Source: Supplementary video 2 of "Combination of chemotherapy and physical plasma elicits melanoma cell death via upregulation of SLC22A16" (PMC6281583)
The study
The authors treat cultured melanoma cells with chemotherapeutic drugs (doxorubicin, epirubicin or oxaliplatin), with a 30 s exposure to cold physical plasma (an argon jet producing reactive oxygen and nitrogen species), or with both, and test tumour cell toxicity and the response of immune cells.

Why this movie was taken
It is one of three co-culture movies. Human SK-MEL-28 melanoma cells received 0.1 µM drug for 24 h and/or plasma; 6 h later human THP-1 monocytes were added. Which treatment this movie shows is not stated in the available text. Red: THP-1 cells pre-loaded with CellTrace Far Red. Green: Sytox Green, a dye marking dead cells. Melanoma cells carry no fluorescent label; the paper shows them in gray, but no obvious gray layer is seen in the frames supplied. Single panel, high-throughput live imaging. The methods give 30 min intervals for 72 h; the movie has about 41 distinct frames, so its frame interval and span are uncertain. No clock or scale bar is visible.

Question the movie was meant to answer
How do the monocytes move, and does the dead-cell signal change, during co-culture with melanoma cells?

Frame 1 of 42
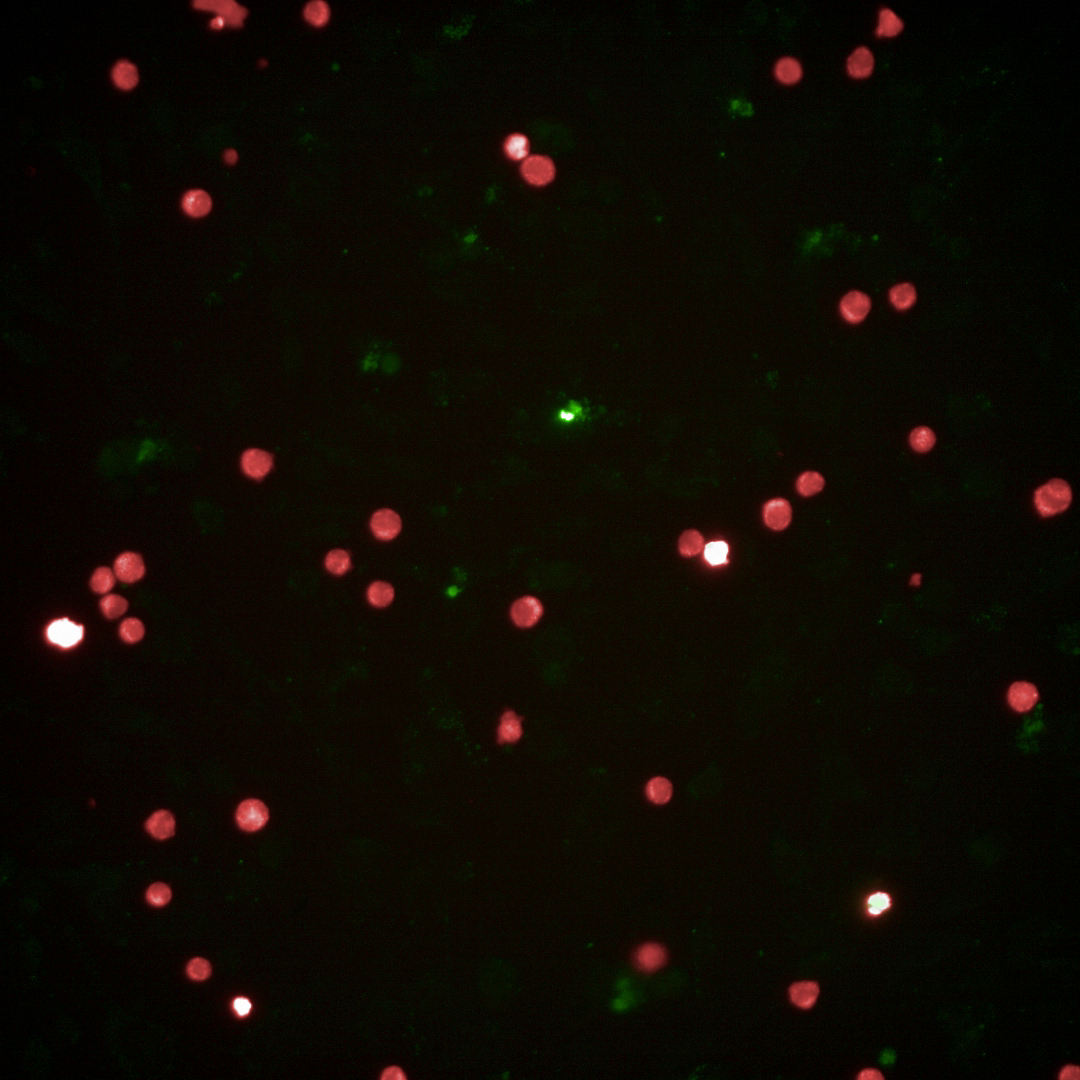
This co-culture pairs adherent SK-MEL-28 melanoma cells, already stressed by drug, plasma or both, with freshly added THP-1 monocytes. CellTrace Far Red binds covalently to intracellular proteins, so it marks each monocyte and is shared between its daughters at division. Sytox Green is kept out by an intact plasma membrane and lights up on DNA only once that barrier fails. In other systems, dying tumour cells release signals such as ATP that can attract or activate monocytes; the movie can test whether these monocytes gather, linger or die.

At the start, most THP-1 cells are smooth, round and scattered singly or in small groups, as expected of an unpolarized suspension line that has recently settled. A few have uneven outlines, perhaps from early protrusions or blebbing. A handful are compact or lobed and so heavily loaded with CellTrace that the signal saturates. They look like shrunken, dying monocytes, and I call them corpses provisionally, but only the one at lower right carries a trace of Sytox; the others show none around their rims, though saturation could hide it in the core. Outside the monocytes, Sytox-channel signal is mostly faint and granular, with one intense compact spot. That spot may be condensed DNA from a dead melanoma cell; the granular patches could be debris or autofluorescence in living, unlabelled cells. Widespread melanoma death is therefore not evident yet.

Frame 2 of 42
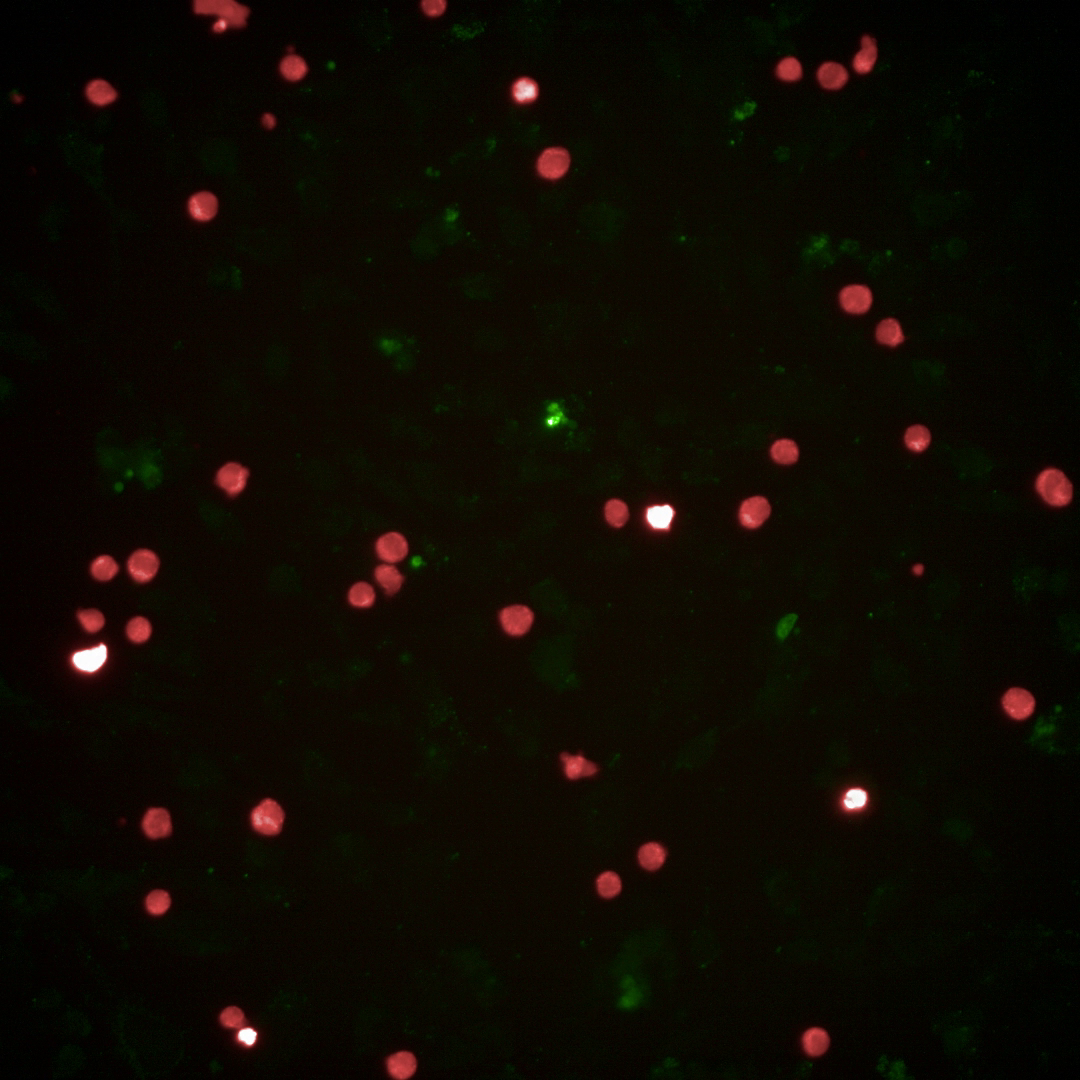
The monocytes reposition by up to several cell diameters without gathering at any one site, but this is not clean evidence of crawling. The intensely bright, presumably dead THP-1 cells shift too, one of them by several diameters, and a dead cell and its round neighbour appear to move the same way while separating slightly. Because these displacements differ in direction across the field, local fluid motion or jostling by the unlabelled melanoma cells beneath probably contributes, rather than one uniform flow. Most monocytes stay round. The irregular one noted earlier, if it is the same cell, now has several pointed protrusions, which fits active cortical remodelling, though blebbing in a stressed cell is also possible.

A smooth, oval Sytox-positive body has appeared where there was none. Its nucleus-like shape suggests a melanoma cell whose membrane has just failed. No labelled monocyte touches it in either frame, so earlier drug or plasma injury is a plausible cause, although brief contact between frames cannot be excluded.

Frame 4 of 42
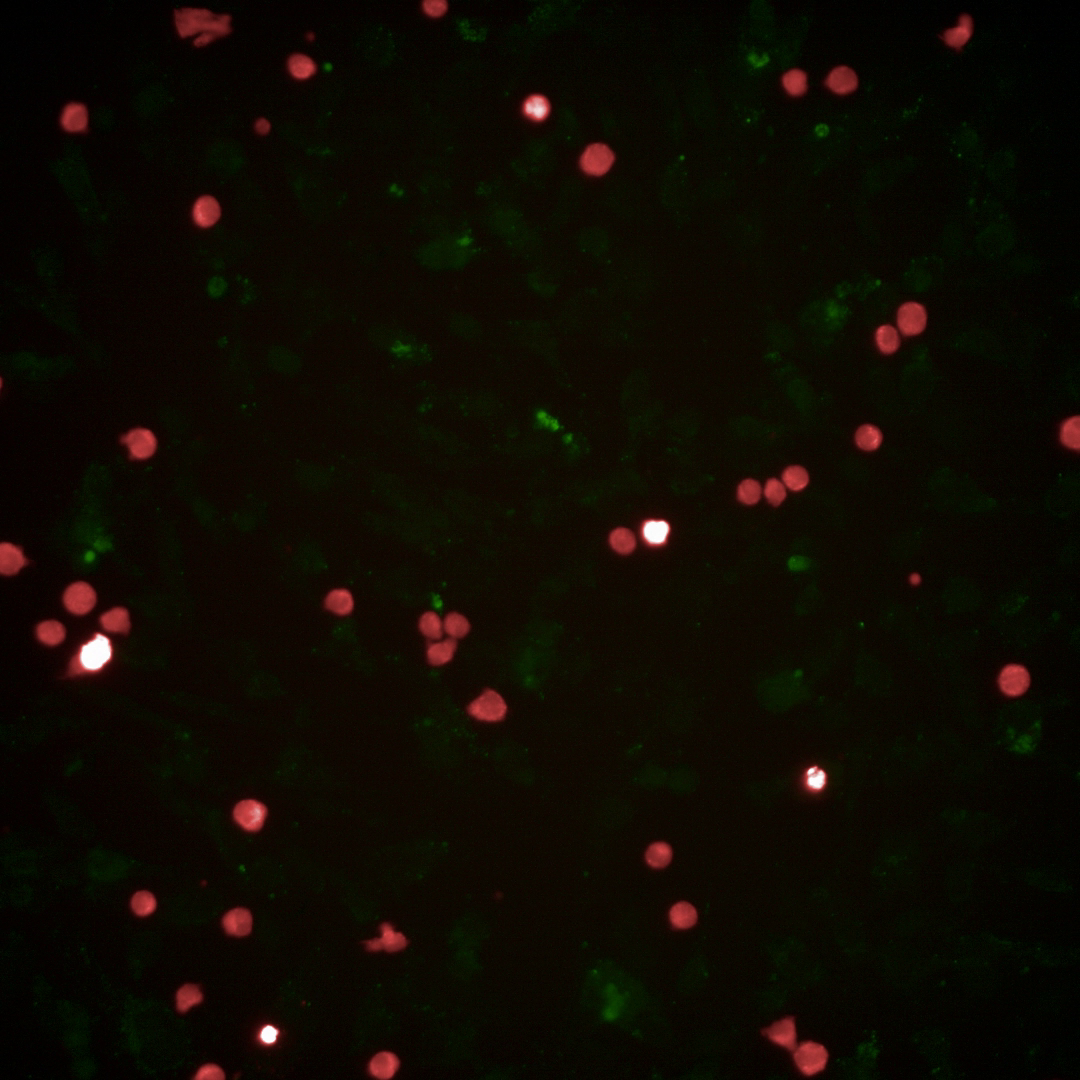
THP-1 cells are probably proliferating beside the stressed melanoma cells. A large round monocyte became elongated and two-lobed, and its place is now taken by two smaller touching cells, the sequence expected of cytokinesis. A second division is possible in the central trio, where a large cell is missing and small ones sit together, but an incoming neighbour could explain it.

Some monocytes also appear to crawl. An irregular, elongated one moved steadily away from two round neighbours that stayed nearly in place, which drift alone explains poorly. Beside the brightest, presumably dead monocyte, another made contact and a tapered, labelled body now adjoins it; this could be adhesion, overlap or early uptake of the corpse.

No wave of Sytox uptake follows. The oval body I read as a newly permeable melanoma nucleus became a crescent, then a compact block while shifting, so a deforming remnant is also plausible. The intense spot has stretched into fragments, consistent with breakdown of dead material.

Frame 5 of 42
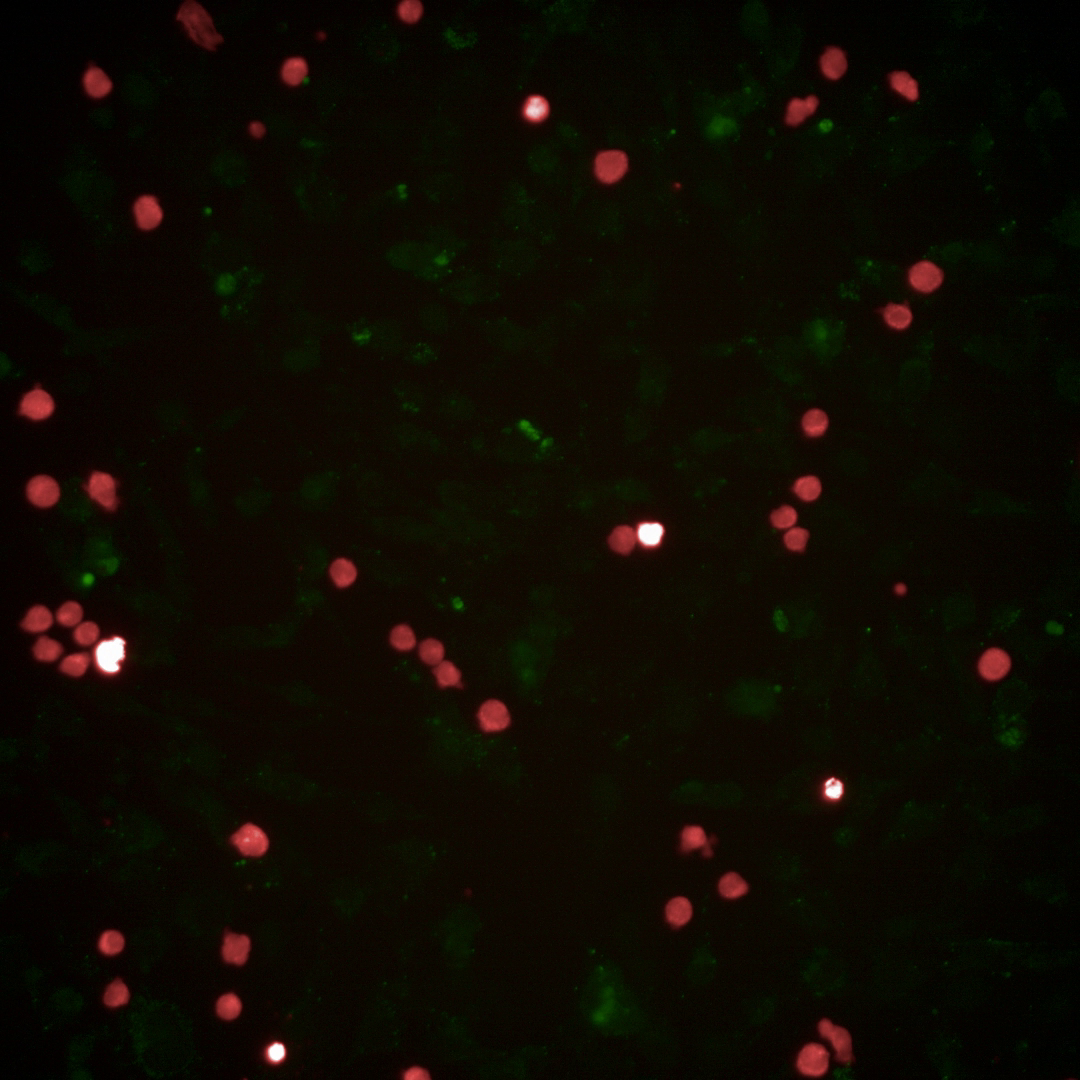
The THP-1 monocytes now look genuinely motile. The intensely bright, presumably dead ones shift by less than about a cell diameter, while several dimmer monocytes travel further, some by about two diameters and in different directions. Drift alone would carry both alike, so over this interval I favour crawling more strongly than at frame 2.

Beside the brightest corpse, five labelled cells now cluster where three and the tapered body had been. A missing large round cell and two small touching ones would fit division, but neighbours also moved and one may have joined. The tapered body has apparently separated from the corpse, which weakens my uptake idea and favours transient contact or overlap. The corpse is notched but not consumed. Elsewhere, the central trio has opened from a triangle into a chain, suggesting weak, renegotiated adhesion.

Sytox gains only a compact body near one edge and a diffuse patch, with no monocytes gathering on them. Melanoma death therefore remains sporadic, without visible recruitment.

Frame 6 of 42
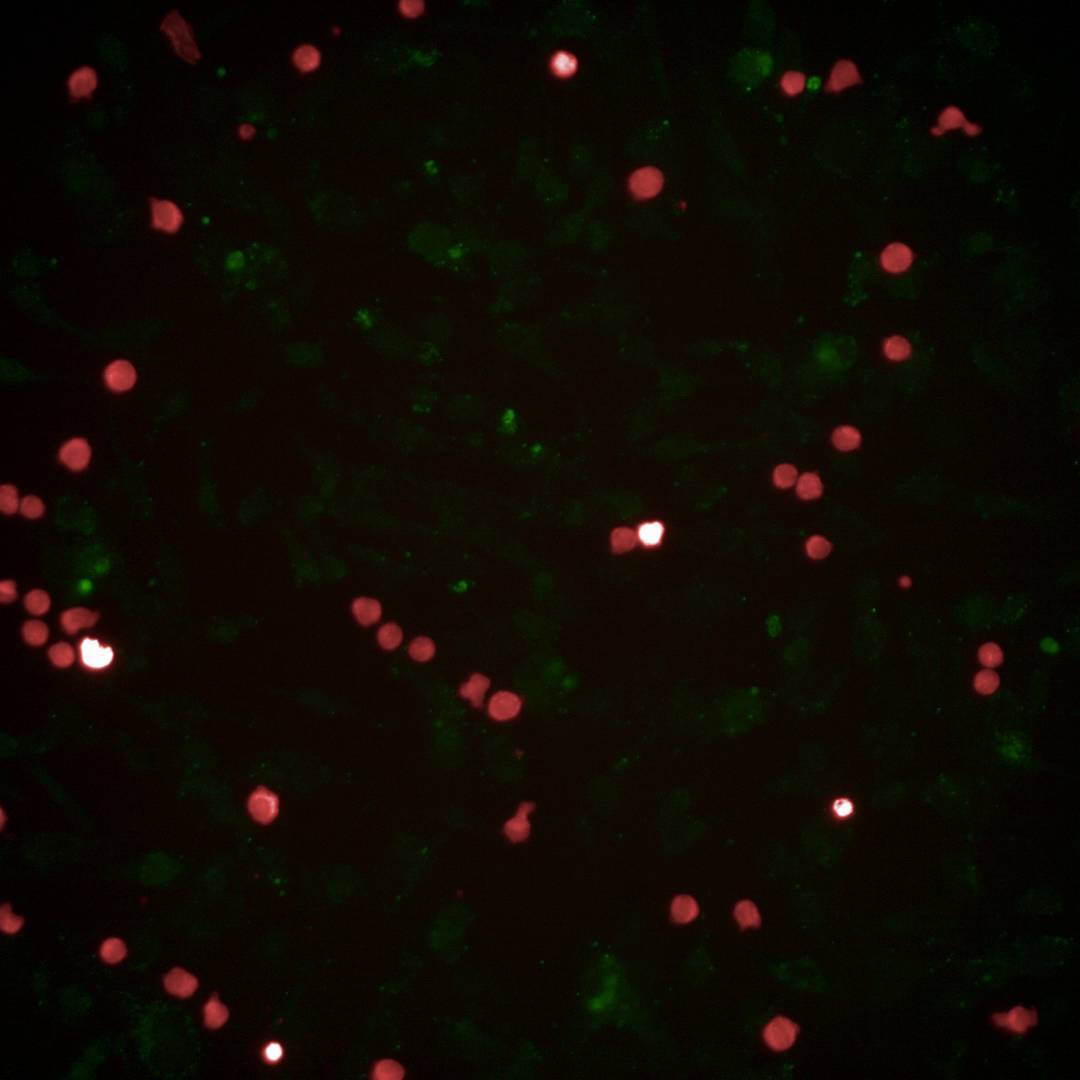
THP-1 monocytes are dividing in this co-culture, and the evidence is now stronger. An isolated large round cell near one edge is replaced in place by two touching cells, each clearly smaller, with no neighbour close enough to be an obvious source. At least this monocyte therefore probably completed mitosis despite the stressed melanoma cells. A second small pair may have arisen similarly, but neighbours moved too much to assign its parent.

Other monocytes swap partners: the central trio apparently gains a solitary cell while one member leaves and meets a large neighbour. Tapered and two-pronged outlines suggest active protrusion. One bright cell, less saturated than the other presumed corpses, travels well over a diameter, so it may be alive or passively carried; nearby Sytox-positive material shifts broadly the same way.

Five monocytes remain beside the notched corpse, which appears to have rotated without being consumed. A small Sytox body now lies between two monocytes without evident uptake, and melanoma death has not clearly increased.

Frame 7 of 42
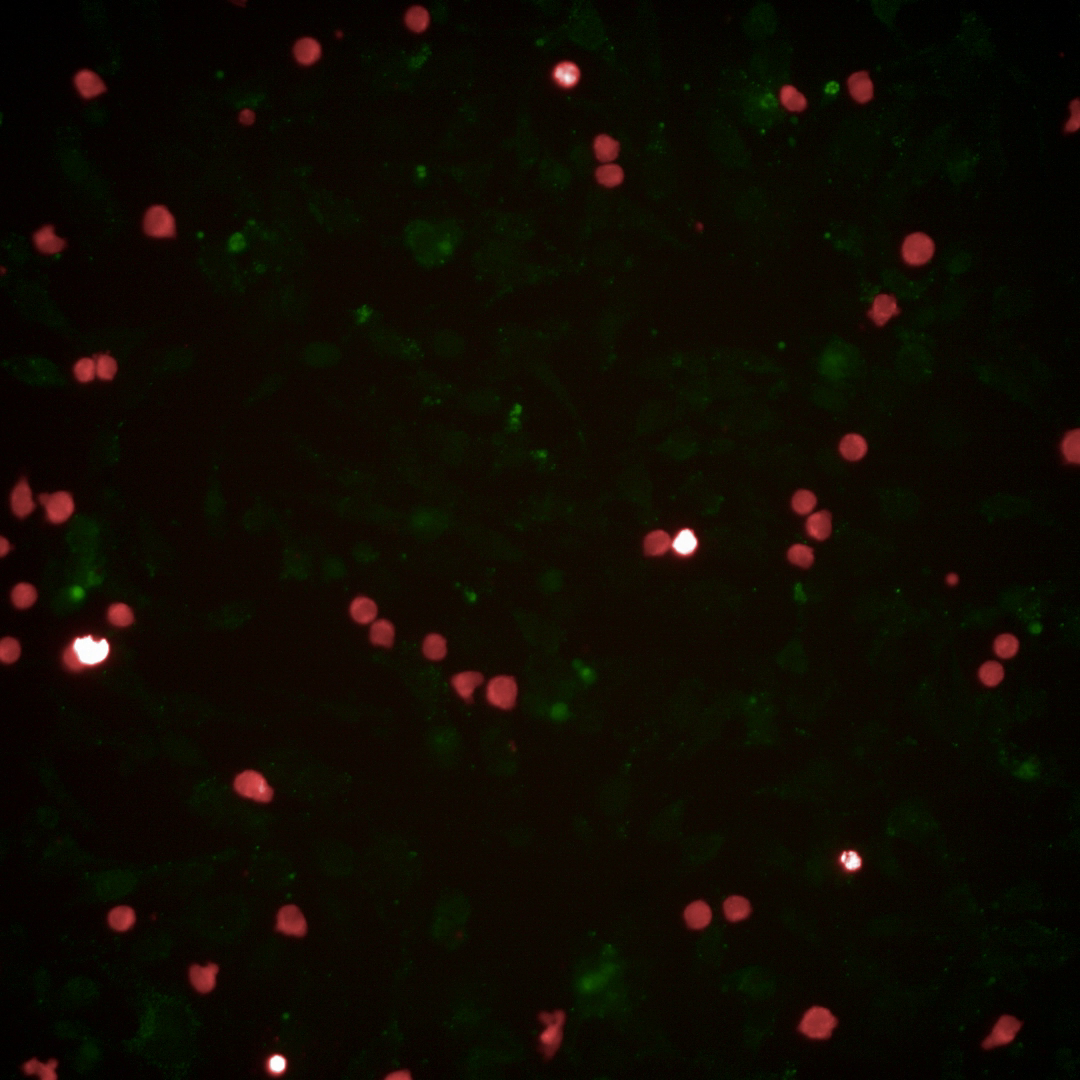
THP-1 proliferation continues: two more large round monocytes have each apparently given way to a touching pair of clearly smaller cells, one pair close to the parent's position and the other just over a diameter away. The division reading is now stronger, and any toxicity from the treated melanoma cells has not stopped monocytes cycling.

Most of the group beside the notched corpse has dispersed, leaving one monocyte pressed against or under it. This argues against lasting recruitment; the remaining contact could be overlap, adhesion or early uptake. Another monocyte and its bright corpse moved together by about a diameter, so they may be attached. The bright, presumably dead cell at lower right and a small labelled fragment each travelled about one and a half diameters, so passive transport is substantial and I made too much of displacement as evidence of crawling at frame 5. Shape is the better clue: one formerly round monocyte is now spiky, from protrusion or blebbing.

Two compact Sytox bodies are more distinct near the central chain, but melanoma death still looks local.

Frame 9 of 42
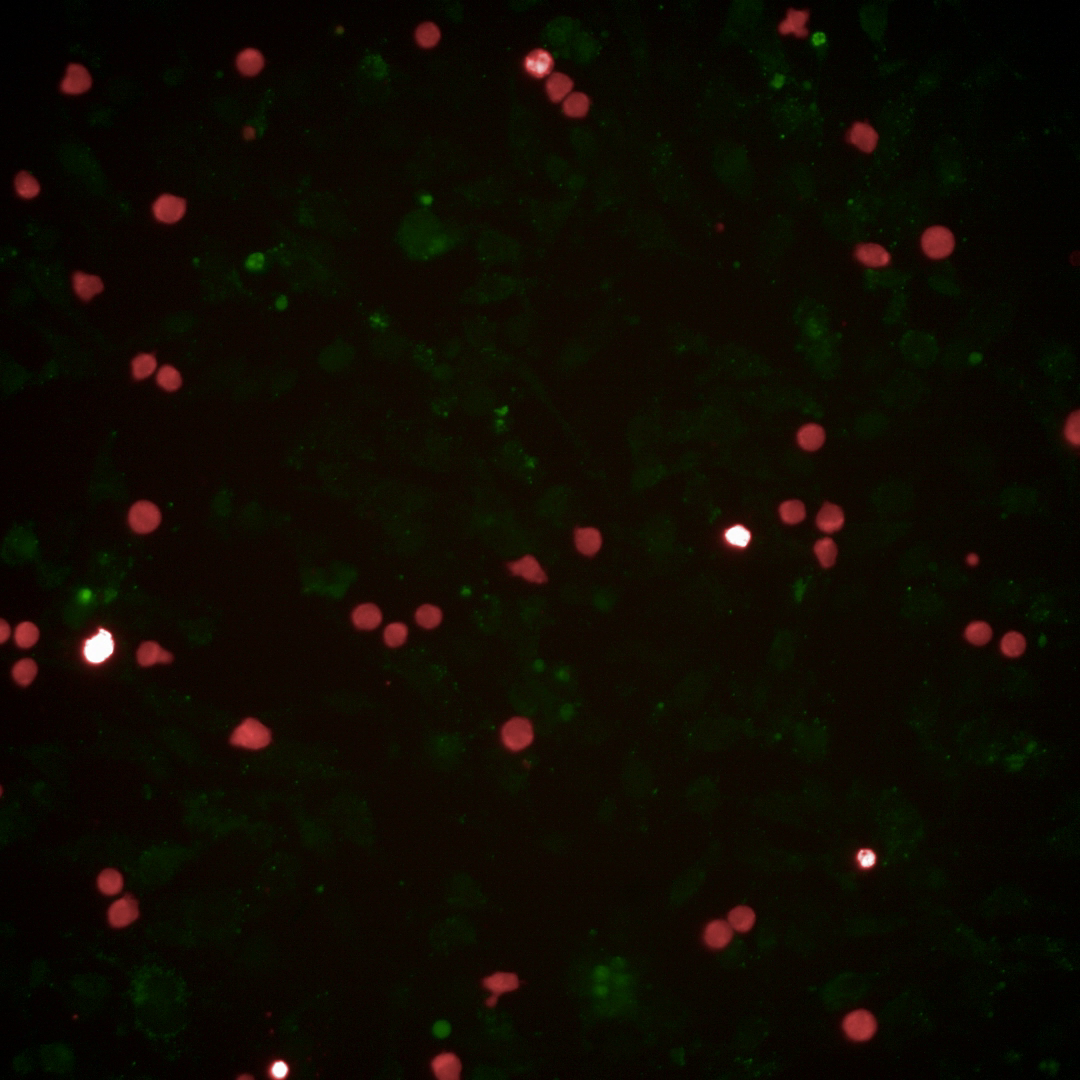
The THP-1 monocytes keep making and breaking contacts, with dead cells as well as with each other, and no corpse is consumed. The monocyte pressed against the notched corpse has come free, as has the one beside the central corpse. That second pair moved in opposite directions, so my suggestion that they were attached now looks wrong. A small pair, perhaps sisters, now adjoins a speckled, presumably dead cell and shifts with it, which could be adhesion or shared drift.

Near the notched corpse, one monocyte has formed a tail-like extension, fitting polarization, while two larger cells with uneven outlines became smooth spheres. They have withdrawn protrusions, possibly rounding for mitosis, but neither has divided.

Several compact Sytox bodies are new, including one smooth and round with no monocyte touching it. A diffuse patch has become a cluster of lobes, suggesting nuclear fragmentation or regrouped debris. Melanoma death still appears scattered rather than monocyte-led.

